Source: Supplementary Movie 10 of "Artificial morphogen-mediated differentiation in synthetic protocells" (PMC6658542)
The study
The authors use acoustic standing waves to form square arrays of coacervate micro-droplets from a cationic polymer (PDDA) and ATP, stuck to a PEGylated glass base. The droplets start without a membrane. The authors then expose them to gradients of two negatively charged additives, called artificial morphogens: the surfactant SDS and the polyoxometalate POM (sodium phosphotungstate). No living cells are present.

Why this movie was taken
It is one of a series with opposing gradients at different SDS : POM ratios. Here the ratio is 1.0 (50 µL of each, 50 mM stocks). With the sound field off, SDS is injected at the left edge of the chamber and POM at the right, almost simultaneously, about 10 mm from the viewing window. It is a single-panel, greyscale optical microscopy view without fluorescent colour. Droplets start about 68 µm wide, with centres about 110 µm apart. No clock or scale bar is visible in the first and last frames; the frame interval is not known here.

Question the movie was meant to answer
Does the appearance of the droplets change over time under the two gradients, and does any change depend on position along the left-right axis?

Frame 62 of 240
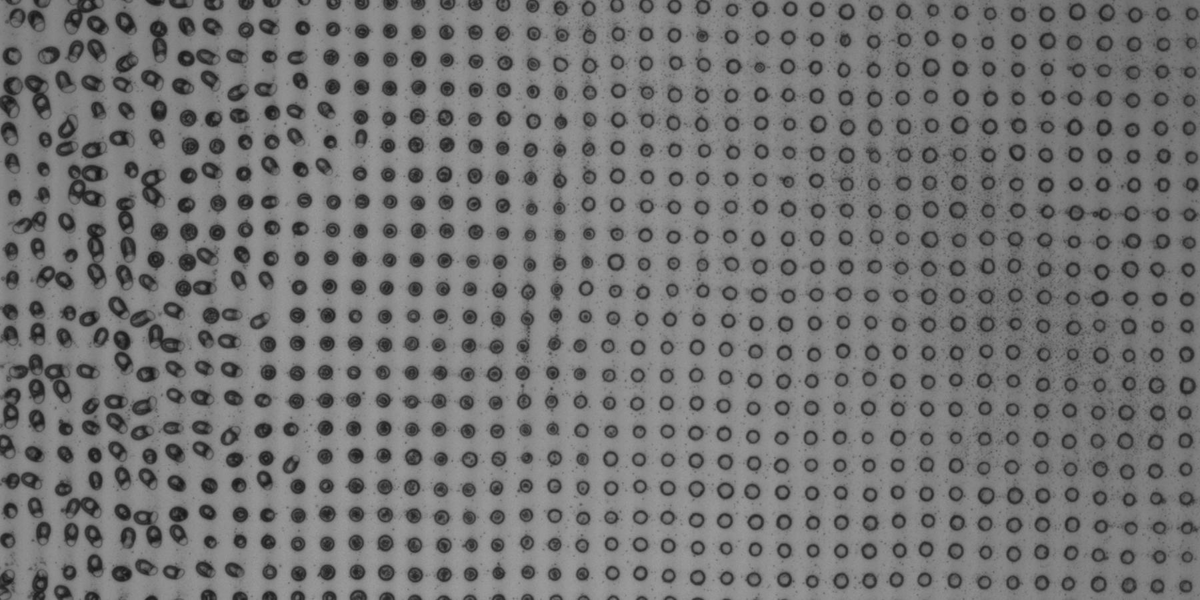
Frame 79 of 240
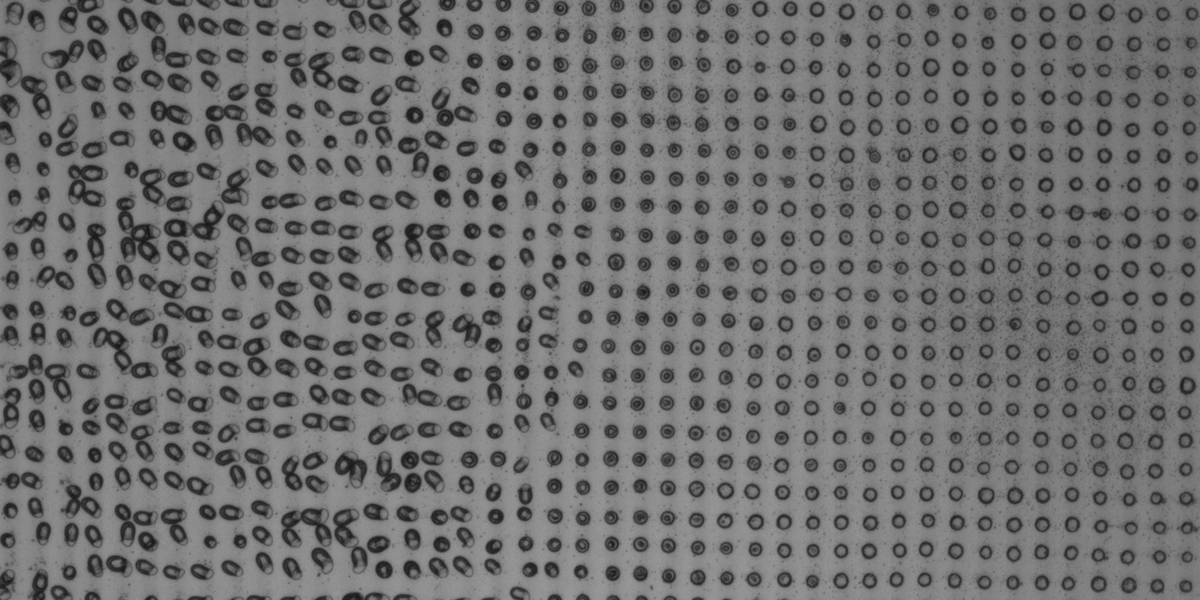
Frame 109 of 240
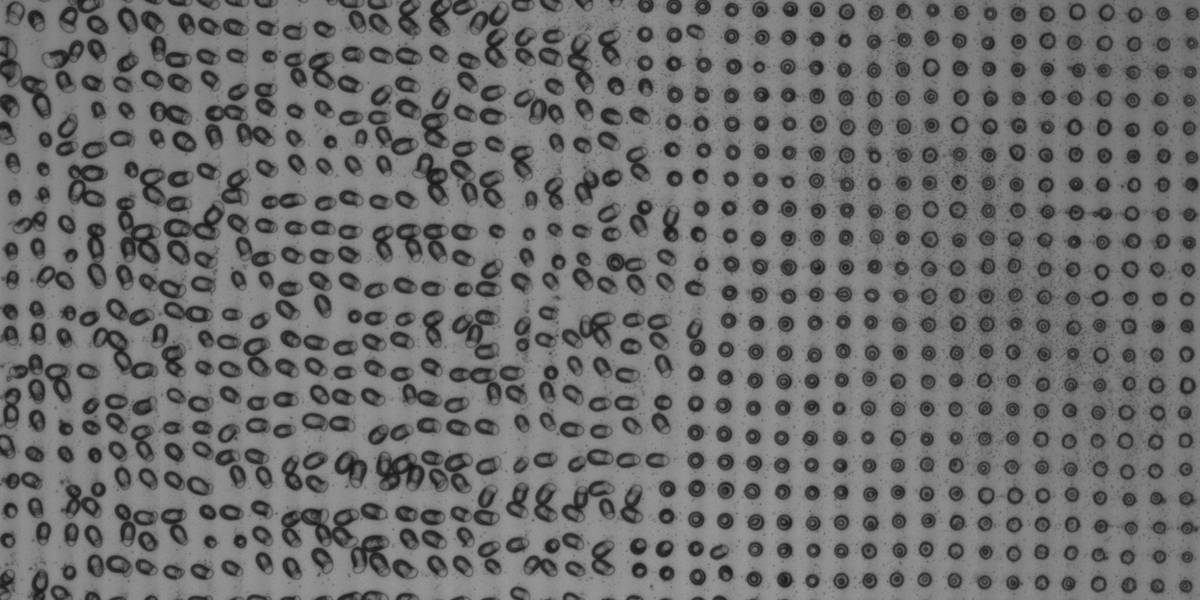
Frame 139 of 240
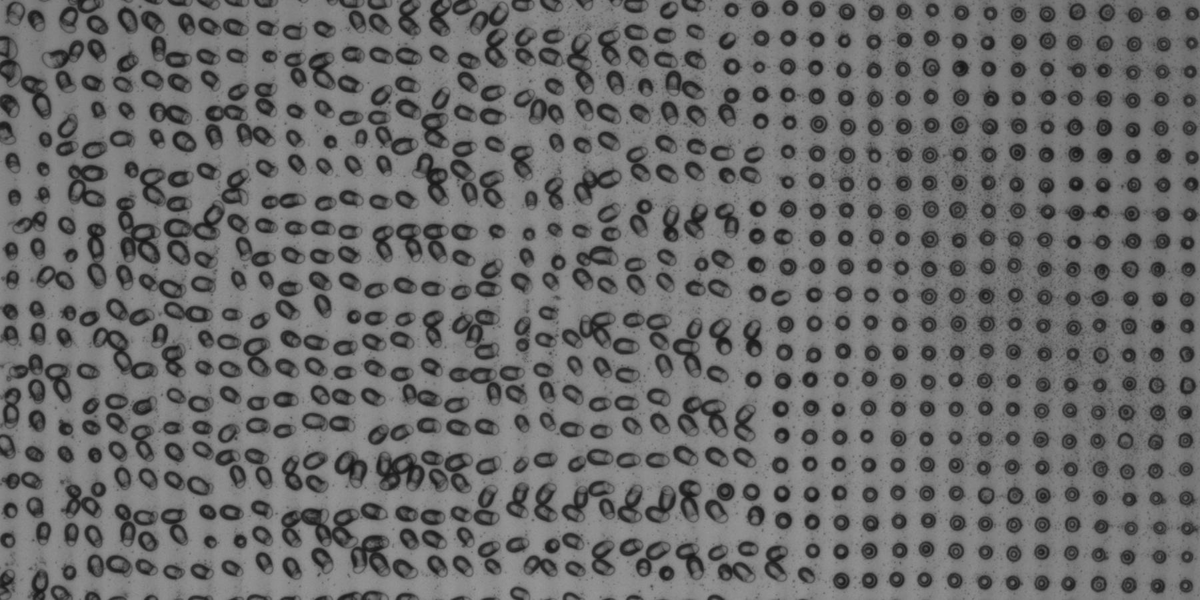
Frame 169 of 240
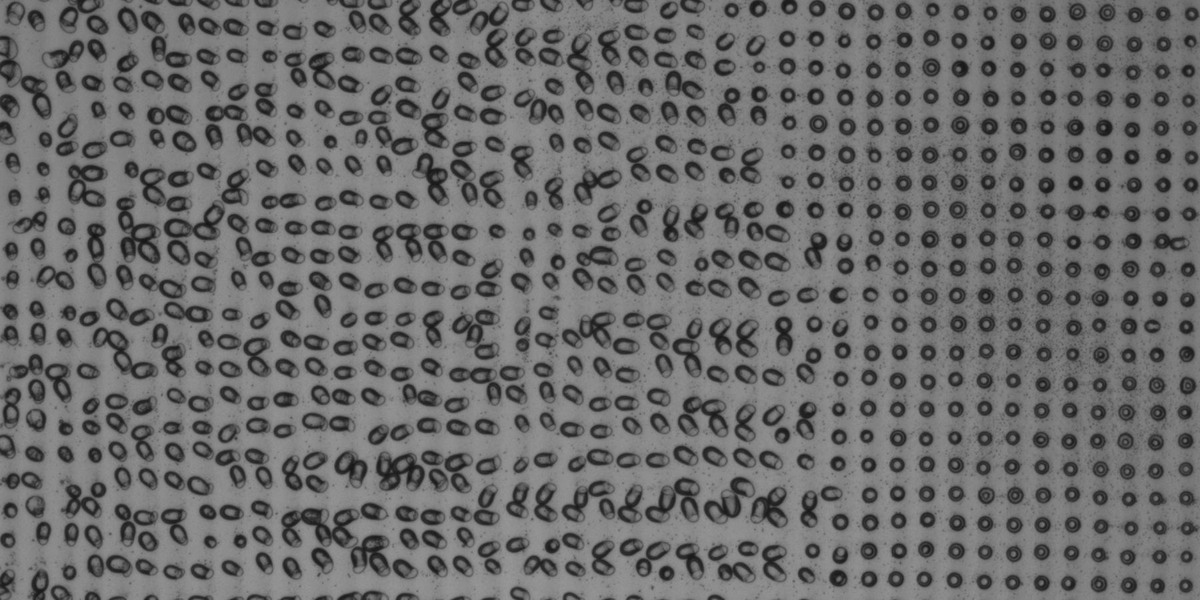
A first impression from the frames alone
Thick-walled bodies shift toward the SDS source while their clear caps stay near the original lattice sites. Seen: by eye, in several middle rows, the thick dark parts lie a fraction of a body length nearer the SDS source than the starting sites. Their clear caps point away from SDS and sit close to those sites. Neighbours that stay round have not moved, so array drift does not explain it. Inference: the body may hinge around a cap that is still attached, or be pulled or driven up the gradient by Marangoni stress, diffusiophoresis or near-wall return flow. Simple drag by flow coming from the SDS side would push bodies the other way. This changes the earlier reading of cap direction, which considered wall softness or flow but not which end moved.

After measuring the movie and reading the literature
Balloon protocells topple together toward the surfactant side
In this movie 165 of 169 measurable displaced droplets ended nearer the surfactant side; the lobed ones seem to fall over in about 20 seconds while their thin clear end stays near the original attachment spot, but why they share a direction is not known.

The cause could not be tested: there is no side view, no flow tracer at body height and no run with the injection sides swapped. What can be shown is the direction of movement and which end moves.

In Movie 10, 165 of 169 measurable displaced bodies end nearer the SDS side. Tracked lobed bodies at x 250-400 (n=29) shift by one starting radius, -8.3±0.3 px, while round bodies at x 850-1000 stay within 0.1 px in x. Their thick end lies 22 px from the old centre and the clear end's tip only 3 px beyond it, so the site lies inside the clear end. About half of the sites were measurable; touching bodies are missing.

The move looks like a fall: round, nested-ring bodies lie down, taking a median 4 frames, about 20 s. The paper already reports vertical growth and collapse onto the substrate, restrained by adhesion. In stirred Movie 4 balloons also lie down, without shared direction (8/17 left). The anchored end is thus ordinary; the shared direction needs explaining.

Movies 8 (86/91) and 9 (57/60 at frame 44, weaker 58/68 at frame 60) also fall toward SDS. Movie 6, with POM alone from the left, leans away from POM in 95/134, a weak bias that is absent at its right edge. 'Away from POM' fits the sign in all four, but SDS may add to it, and each condition is one movie.

Falling into space left by neighbours is unlikely: bodies fall left in 66/69 cases when the left neighbour fell first and 37/38 when it did not.

Flow is a serious rival. Specks ran toward SDS and image-up before lobing, so drag could push the observed way, contrary to the first reader's argument. Against drag, specks later turn to -103° while bodies fall near -160°, flow is weak at x 0-300 during falling, and Movie 8 specks show no leftward drift. Specks may sit at another height. Uneven swelling is supported only by elimination.

All five main figures, the movie descriptions and Supplementary Fig. 29 show lobed bodies or counts, but I found no fall direction stated or plotted; other supplementary pages were only word-searched. Four literature searches found no match (34-36, 39). Verdict: observation confirmed; hinge idea well supported but inferred; SDS attraction disfavoured, not excluded; cause open.

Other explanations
1. Near-glass flow away from POM (about 30%). For: Movie 10 specks ran toward SDS and image-up before lobing (-136 to -143°, R 0.66-0.73, 140-179 triplets per zone, 7-15 in shuffled frames); Movie 6 specks drift right, Movie 9 right-hand specks left; POM injected at the base. Against: at frames 46-76, x 0-300, where bodies were falling, speck flow was weak (R 0.25, 53% left); by frames 110-150 specks run at -103° while bodies fall near -160° at x 600-800; Movie 8 specks show no leftward drift (x 0-800: 47-48% left) although 86/91 bodies fall left. Speck height unknown; Movie 6 drift is weak (R 0.22-0.46 in most zones).
2. Uneven swelling or stiffening (about 30%). For: direction persists when specks turn. Against: no wall measured; support is by elimination.
3. Pull toward SDS (about 15%). For: three opposing movies, and the strongest bias is where SDS is present. Against: Movie 6 has a weak bias without SDS (95/134).
4. Falling into space left by fallen neighbours (about 5%). Against: fell left 66/69 when the left neighbour fell earlier, 37/38 when it did not, and 32/34 when the right neighbour fell earlier; up/down neighbours rho 0.18, p 0.32, n=32.
5. Stage tilt or other setup bias (about 10%). Against: Movie 6 leans the other way, but setups may differ.
The remaining 10% is unassigned.
6. Array drift or centred elongation: excluded.
The first reader's 'drag would push the other way' assumes flow from SDS; most measured speck drift has the opposite x-direction.

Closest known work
PMC6658542 (source; opened, passages and all main figures) is nearest: same vertical growth, adhesion and collapse. Left as new: the shared fall direction and which end stays put, with counts. PMC5059748 (opened, passages): same PDDA/ATP arrays, firm attachment and a reactant gradient; reports a fluorescence wave, no toppling in those passages. PMC6941959 (not opened; listing): POM coacervate vesicles and buoyancy. PMC9933534 (not opened; listing): diffusiophoresis and diffusio-osmosis, a generic mechanism. Four searches (34-36, 39) listed no report of balloon fall direction in a gradient.

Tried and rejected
Array drift and centred elongation. Neighbour-driven falling. SDS as necessary for any bias (Movie 6; weak). Constant agreement of drag with fall direction (fails in Movie 8 and late Movie 10). A check gave no output; redone in 13, 14. First speck histogram (33) replaced by tracks with shuffled controls (37). A check's front-time gradient is unreliable at x 0-100 and 500-600. Movie 8 was redone from frame 60 after an 11-px shift (31). The elongation-only filter in checks mixed unfallen bodies with fallen ones; a check uses displacement instead. Movie 9's apparent array offset reaches about 5 px late (31), so frame 44 is preferred and frame 60 is reported as weaker.

